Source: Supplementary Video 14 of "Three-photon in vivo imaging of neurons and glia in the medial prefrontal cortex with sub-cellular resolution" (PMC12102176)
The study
The authors built a three-photon microscope and use it through a chronic cranial window, without implanted lenses or prisms, to image neurons, dendritic spines, microglia and astrocytes in the mPFC of living mice.

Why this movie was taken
It belongs to the calcium imaging part, done in awake, head-fixed mice on a rotating disc. A Cre-dependent virus put the green calcium sensor GCaMP6s (brighter when calcium rises) into VGluT2-positive (glutamatergic, excitatory) neurons of a vGlut2-Cre mouse. No stimulus or drug is mentioned. The movie is a single greyscale panel of one imaging plane 1100 µm below the brain surface, in the prelimbic mPFC (layer V), excited at 1300 nm. Recordings of this type were made at 10 frames per second or faster. The printed clock runs from 00:00 to 01:39, read here as minutes:seconds. Scale bar 100 µm.

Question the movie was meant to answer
At this depth in an awake mouse, can individual neurons be made out, and does their GCaMP6s signal change over time?

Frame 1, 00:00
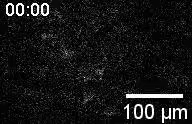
The neurons here are glutamatergic cells of prelimbic layer V, a main output layer of the mPFC. From other work, its large pyramidal neurons gather local and long-range input on their dendrites and send axons to targets such as striatum, amygdala, thalamus and brainstem. When such a cell fires, voltage-gated channels let calcium into the soma. GCaMP6s binds that calcium and brightens within a few hundred milliseconds, then dims over a second or more as pumps and exchangers clear it, so the sensor reports bursts better than single spikes. Only Cre-expressing, infected cells carry it; interneurons, glia and unlabelled neurons stay dark. With no stimulus mentioned, the movie should follow ongoing activity in an awake mouse and test whether single cells can be followed 1.1 mm down.

At the start, most labelled cells are probably near resting calcium, where GCaMP6s is dim. A handful of faint patches, roughly 10–20 µm across, stand slightly above the background and fit the size of layer V somata, though none has a clear outline. They could be weakly active cells or resting cells with more sensor; one frame cannot separate these. Isolated bright specks are probably photon noise, so a real transient should brighten a whole soma over several frames.

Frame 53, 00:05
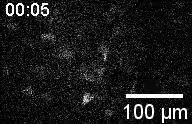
One layer V neuron probably fired a burst, or several close together, and its soma loaded with calcium. The lower-middle soma, about 18 µm across, stays level until about 00:03, then more than doubles and is the brightest cell by 00:05. A climb of one to two seconds is slower than GCaMP6s's own rise, so repeated spiking probably added calcium faster than pumps cleared it.

Above it, a narrow structure about 15 µm long starts earlier, at about 00:01–00:02, and is bright by 00:04. Its head start of about two seconds means it probably belongs to another cell. It could be a dendrite filling with calcium or the cytoplasmic rim of a soma, since GCaMP6s is largely kept out of the nucleus. A soma near the upper-left corner also emerges between 00:02 and 00:04, and the left-hand lower-left cell begins to rise from about 00:04; both are probably spiking.

The whole field, including tissue between the somata, brightens by about a fifth over these five seconds. The small gains of the central pair and its neighbours may be no more than that, but the two- to several-fold rises of a few cells are cell-specific.

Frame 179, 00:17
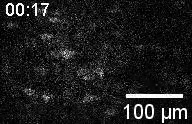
Activity in this patch of layer V is passing to another set of excitatory neurons. The two lower-left neurons make the clearest new rise: from about 00:15 to 00:17 the right-hand one more than triples and the left-hand one nearly doubles, probably through near-simultaneous spiking. The neuron above and to the left of the central pair gains more modestly over the same seconds.

The cells that were active first are clearing calcium. The lower-middle neuron is near its peak to about 00:07, loses about a third of its signal by 00:10–00:12, then holds at roughly twice its opening level, which suggests that the burst ended but some firing continued. The narrow structure above it fades from 00:07 to 00:10, so it probably belongs to another cell. The upper-left corner soma is strongest around 00:08–00:10 and then fades. The right-hand member of the central pair firms up by 00:07 and stays visible.

In the last quarter-second the lower-middle soma turns faint and spread out, just as the right pair member and the area of the narrow structure also dim and a soma at the upper left brightens. Changes this abrupt and mixed point to a shift in focus rather than to calcium clearance.

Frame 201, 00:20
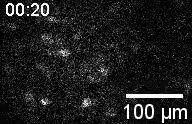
The brain has probably shifted slightly along the imaging axis, changing which slice of each neuron is seen. From late 00:17 to 00:20 the right member of the central pair loses nearly half its signal, the left member fades towards the background and the area of the thin structure goes dark, while the upper central, lower-middle and a smaller upper-left soma brighten. These changes begin within the same half-second, so movement is a simpler explanation than several neurons starting and stopping together.

The lower-middle neuron's soma re-forms within about a second of 00:17, softens slightly, then is brighter again by 00:19. GCaMP6s can rise that fast, and some renewed spiking is possible, but the timing means its gain cannot be credited to firing alone. The same caution applies to the upper central neuron's brightening. The right-hand lower-left cell dims until about 00:19 and brightens again, without passing its 00:17 level.

At 00:20 the movement becomes obvious: the lower cells sit roughly 8–9 µm further down while the upper ones barely follow vertically and the upper central cell slides about 5 µm to the left. The tissue was probably moving while the image was being scanned, perhaps as the mouse moved.

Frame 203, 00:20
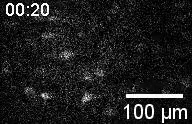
The tissue is moving faster than the neurons' calcium is changing. Within the same clock second, the three lower somata swing back up by about 7–11 µm, roughly undoing their earlier displacement. The upper central neuron instead shifts a few micrometres down and to the right, and the central pair slides left. Neurons cannot migrate this fast, and one rigid shift would carry them all the same way. The brain probably rebounded while the image was being scanned line by line, perhaps as the mouse moved or adjusted its posture.

The lower-middle neuron and the right-hand lower-left cell stay bright through the swing, as expected if GCaMP6s is still calcium-bound, since it unbinds too slowly to reset in a fraction of a second. The other lower-left cell regains a compact soma and the left member of the central pair reappears, so their earlier blurring and fading probably owed much to movement. Neither change is good evidence of new spiking.

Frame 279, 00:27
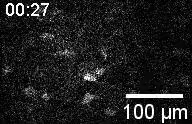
The left member of the central pair has probably just fired a burst. Its soma stays faint through 00:26, then becomes the brightest cell in the field by 00:27, filling an area about 20 µm across. A jump within about a second fits GCaMP6s responding to a cluster of spikes. Its right-hand partner, already lit, barely changes, and the neighbouring somata keep their places, so a focal shift is a weaker explanation than it was at 00:20.

The right-hand lower-left neuron follows the opposite course. It is brightest at 00:21–00:22, then fades over about five seconds, as if spiking slowed and calcium was pumped out. Because it stayed bright after the tissue had settled, its earlier rise now looks more like real activity than movement. The lower-middle cell dims only mildly.

A thin process about 40 µm above the central pair also stands out at 00:27. It may be a dendrite, but nothing visible connects it to the firing soma.

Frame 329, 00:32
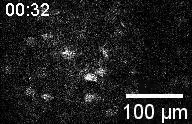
The upper central neuron probably starts firing more strongly while the left member of the central pair keeps its calcium high. The upper neuron is diffuse at 00:28, firms up over 00:30–00:31 and is a bright soma about 20 µm across by 00:32. This stepwise climb suggests several rounds of spiking, with calcium entering faster than pumps clear it. Nearby cells hold position and change little, so a field-wide focal shift is unlikely, though a small local one remains possible.

The left pair member stays the brightest cell for the full five seconds. A single brief burst would probably have dimmed visibly by now, so my 00:27 reading should be extended to continued or repeated firing.

The thin process above the pair strengthens by 00:28, holds to about 00:31 and then softens. A hazy patch beside its upper end suggests that it could be a soma's rim or a dendrite leaving one. A faint patch at upper left appears only at 00:32, too briefly to call.

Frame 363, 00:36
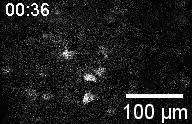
The lower-middle neuron probably enters a new round of firing. Its soma is diffuse at 00:33, re-forms by 00:34 and has nearly doubled by 00:36, when it is among the brightest in the field. A climb over two to three seconds suggests repeated spikes adding calcium faster than pumps remove it. Its tapered lower-left end brightens with it. That taper was also there when the cell was bright earlier, so it is probably a fixed part of the neuron, such as the base of a dendrite, rather than a new slice through it.

The left member of the central pair has now stayed bright for about nine seconds, which strengthens the case for sustained firing, since it was faint before 00:27. The upper central neuron also holds its gain, with little further rise.

The right-hand lower-left neuron and the thin process above the pair fade, probably as calcium is cleared. The faint upper-left patch peaks at 00:33 at about twice its usual level and fades by 00:35. That rise and slower fall fit a short calcium transient in another, dimmer soma. With neighbouring somata nearly in place, these separate courses favour cell-specific activity, though a small focal shift could contribute.

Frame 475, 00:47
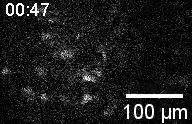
The lower-middle neuron probably fires its strongest round so far. Its soma dips by about a quarter to 00:40, recovers by 00:41 and peaks near 00:42, higher than at 00:36, then eases slowly to 00:47. The dip and rebound suggest that spiking paused and resumed before thinning out.

Other neurons follow their own courses. The left member of the central pair is strongest near 00:38, then loses roughly a quarter of its signal by 00:47 but remains one of the two brightest cells. The upper central neuron declines from 00:39 to 00:43. A smaller soma touching the left-hand lower-left cell lights up at about 00:38–00:41.

Activity then appears further left. The soma at the field edge triples between 00:43 and 00:45 and has already lost part of this by 00:47, the shape of a burst followed by calcium clearance. The cell just inside it doubles over the same seconds and fades little. Their close onsets could come from shared input. The thin process above the pair has a brief transient at 00:46–00:47.

At 00:47 most cells sit about 2 µm to the left, too little to explain these changes. A short, thin streak at upper left appears only then and is not evidence of spiking.

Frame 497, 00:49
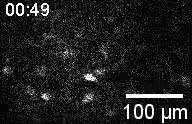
The right-hand lower-left neuron probably fires a new burst, the clearest change in these two seconds. Its soma doubles from late 00:47 to 00:49, with most of the gain in 00:48. It keeps gaining as the tissue settles back by about 2 µm, so spiking explains the rise better than movement.

The left member of the central pair also strengthens, by about a fifth to a quarter, and is a compact, elongated soma about 22 µm long and the brightest in the field at 00:49. It was already well lit at 00:47, so this is probably added spiking in a cell that had never returned to its early level, rather than a start from rest. Its right-hand partner stays moderately lit without a matching rise. Shared input could link the two brightening cells, but one coincidence cannot show it.

A soma at the far right edge starts to brighten. The upper central neuron keeps fading, probably as its calcium is cleared, and the lower-middle cell holds nearly level. These different trends argue against a global brightness change, though a slight tilt in focus could contribute. The upper-left streak disappears almost at once, which favours brief movement or noise over a calcium signal.

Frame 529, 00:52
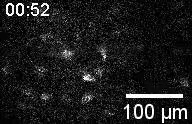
The upper central neuron has probably begun a new burst. Its soma sinks to a diffuse patch by 00:51, then becomes a distinct, rounded cell about 20 µm across early in 00:52 and stays lit, so the fading I described at 00:49 has ended. A rise within about half a second fits GCaMP6s responding to clustered spikes.

The thin process above the pair lights up about a second earlier, around 00:51, peaks in 00:52 and remains bright. A hazy patch again sits at its upper end, which keeps a dendrite or somatic rim possible.

The right-hand lower-left neuron peaks near 00:50 and has lost more than a third of its signal by 00:52, probably as calcium is cleared. The left member of the central pair also dims after 00:50, but only slightly. The soma at the far right edge peaks near 00:51, more than double its level at 00:47, then begins to fade, another probable burst outside the central group.

The lower-middle cell dims, and at 00:52 it shows a brighter rim around a darker centre, consistent with sensor excluded from the nucleus, though noise in a single image could mimic this. Somata sit only 1–2 µm to the left, too little to account for the upper central cell's rise.

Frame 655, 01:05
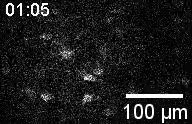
Firing is probably passing through these layer V neurons in turn, each loading calcium as another clears it. The upper central neuron keeps gaining to 00:56–00:57, when it is the brightest cell, so the burst I placed at 00:52 probably continued. It then falls, quickly at first, losing half of that gain in about 1.5 seconds. That is within the range reported for virally expressed GCaMP6s in mouse frontal cortex (half-decay 1.8 ± 1.1 s; PMC4177405), so its strong firing may simply have stopped. The lower-middle neuron strengthens as that decline begins, is brightest at 00:59 and eases after 01:01. The right-hand lower-left neuron stays faint to 01:01, then is bright by 01:03, the clearest sign of a new burst.

The left member of the central pair dips at 00:56–00:57, recovers to a peak near 01:01–01:02 and softens by 01:05. During its dip, a patch directly beside it brightens two- to threefold for two to three seconds, so this is probably a separate, neighbouring neuron. The right-hand partner changes little. The thin process fades by 00:57 and the inner of the two left somata also weakens.

Somata keep their places, favouring cell-specific activity over movement, though a small focal change remains possible.

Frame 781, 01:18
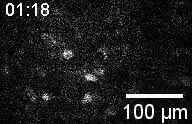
Several of these layer V neurons probably fire strongly at nearly the same time. After a lull at 01:07–01:10, the upper central, left central-pair and lower-middle neurons climb from about 01:10–01:11 and are bright by 01:13. The right-hand lower-left neuron fades to 01:10 but then joins, rising over 01:11–01:15. The upper central cell gains most, peaks at 01:14–01:15 and is still well lit at 01:18, longer than one brief burst should keep GCaMP6s bright, so spiking probably continued.

A focal shift is an unlikely cause: the right member of the central pair, which dimmed sharply when the tissue moved at 00:18–00:20, holds steady here, and the somata keep their places. Shared input could align the cells, but neurons that burst this often will sometimes coincide by chance. The left-hand lower-left cell stays apart, peaking at 01:08–01:09 and then softening.

The thin process above the pair brightens several-fold between 01:12 and 01:14, holds to about 01:16 and has lost about half its signal by 01:18. The hazy patch at its upper end rises with it, so the two probably belong to one cell. The curve beside a dark centre at 01:18 could be a cytoplasmic rim around a nucleus, but a tapered soma leading into a dendrite fits as well.

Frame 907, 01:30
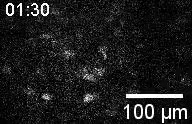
The neurons that brightened nearly together around 01:13 now go separate ways, which supports cell-specific firing over a shared focal change. The upper central neuron keeps sinking from its earlier peak and is diffuse by 01:30. The left member of the central pair instead strengthens again and is bright from 01:18 to 01:22, then weakens. Both declines last far longer than GCaMP6s takes to dim, so spiking probably tapers while pumps clear calcium.

The lower-middle neuron strengthens by 01:20 and stays bright to about 01:27, peaking near 01:24, which suggests repeated firing. Its tapered lower-left end is clearest while it is brightest, modestly favouring the base of a dendrite. The right-hand lower-left neuron fades to about 01:25 and roughly doubles by 01:28–01:29, probably through new spikes. Its left-hand neighbour has a smaller, earlier transient at 01:26–01:27, so the two need not fire together.

The thin process nearly disappears by 01:24–01:26 and returns by 01:30, without the clear dark centre, so a somatic rim is not established. The patch beside the left pair member strengthens from 01:24 as that cell weakens, as expected of a separate neighbouring neuron, though a slightly different focal slice remains possible.

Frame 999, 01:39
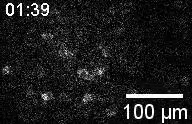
The thin process above the pair carries the clearest calcium transient of this interval, probably from a burst in its parent cell. It brightens from 01:30 to 01:32, stays strong to about 01:34 and fades by 01:36. The hazy patch at its upper end rises and falls with it, so they probably form one cell, either a tapered soma leading into a dendrite or a somatic rim. Nearby somata do not follow, which favours real activity.

The left-edge soma has a brief transient at 01:33 and brightens again in the last second, probably two short bursts. The patch beside the left pair member strengthens to about 01:37 while that cell has sunk close to its early level. By 01:39 the two look like one curved outline, but their opposite courses suggest two touching neurons. Tissue movement is an unlikely cause, since the cells stay within about 1 µm of their usual places.

The right-hand lower-left neuron softens to about 01:36 and recovers by 01:38–01:39, probably through renewed spikes. The lower-middle cell eases by about 01:32, then mostly holds. The upper central neuron stays dim, with little change.

Overall, individual layer V neurons can be followed here, and their GCaMP6s signals change largely independently, though firing rates cannot be read directly.

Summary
Glutamatergic layer V neurons admit calcium through voltage-gated channels when they spike. GCaMP6s binds it and brightens, then dims as pumps and exchangers clear it. Most labelled cells start near the background at 00:00, and the whole field brightens over roughly the first ten seconds. The lower-middle neuron probably fires by 00:05, and the two lower-left neurons at 00:15–00:17. From late 00:17 to 00:20 brain movement, probably partly axial, mixes with the calcium signals. The left member of the central pair brightens at 00:27 and, though it rises and falls, stays well above its early level until about 01:30. The upper central neuron joins by 00:32, and the lower-middle neuron has its strongest peak near 00:42. The left-edge soma bursts near 00:45, the upper central neuron peaks near 00:57 and the right-hand lower-left neuron brightens by 01:03. Several cells climb together at 01:11–01:15, then diverge. At 01:39 the right-hand lower-left neuron is bright while the upper central neuron is diffuse. Activity thus probably shifts among neurons, with slow changes suggesting varying spike rates.

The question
Yes for seeing single cells and signal changes, with some limits on how much of each change is neural. At 00:36, separate soma-sized neurons stand out at 1100 µm, and several are recognisable in the same places at 01:05 and 01:39. Their GCaMP6s signals change over time. The left pair member is weak at 00:20 and bright at 00:36, whereas the right-hand lower-left cell does the reverse and is bright again at 01:05. The right pair member stays almost constant after about 00:21, and apart from 00:20 the tissue stays within about 2–3 µm of its usual position, so most later changes cannot be blamed on movement or global brightness. Noise limits single-image readings, the 00:18–00:20 movement and early field brightening limit the first part, and spikes cannot be counted.

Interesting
First, the left pair member stays raised for about a minute after 00:27, while its adjacent partner changes little. This could be ongoing or repeated firing, distantly like the persistent delay activity seen in prefrontal cortex during working-memory tasks in macaques (PMC12949571), although no task is mentioned here. Slow calcium clearance alone is unlikely, because virally expressed GCaMP6s usually halves within a few seconds (PMC4177405). I am fairly sure of the plateau, less sure of its cause. Targeted electrical recording with imaging would test it.

Second, four neurons and the thin process brighten at 01:11–01:15, then separate. The steady right pair member makes a focal shift unlikely. Shared input, perhaps tied to arousal or running, could align them, but cells that burst this often could coincide by chance. My confidence in a common drive is low. Wheel and pupil tracking and correlations over many events would help.

Third, the thin process above the pair has its own transients, five clear ones across the movie, and the hazy patch at its upper end follows them. It could be a tapered soma leading into a dendrite, or a somatic rim. I am confident that it changes on its own, but unsure what it is. A z-stack with a structural label would decide.

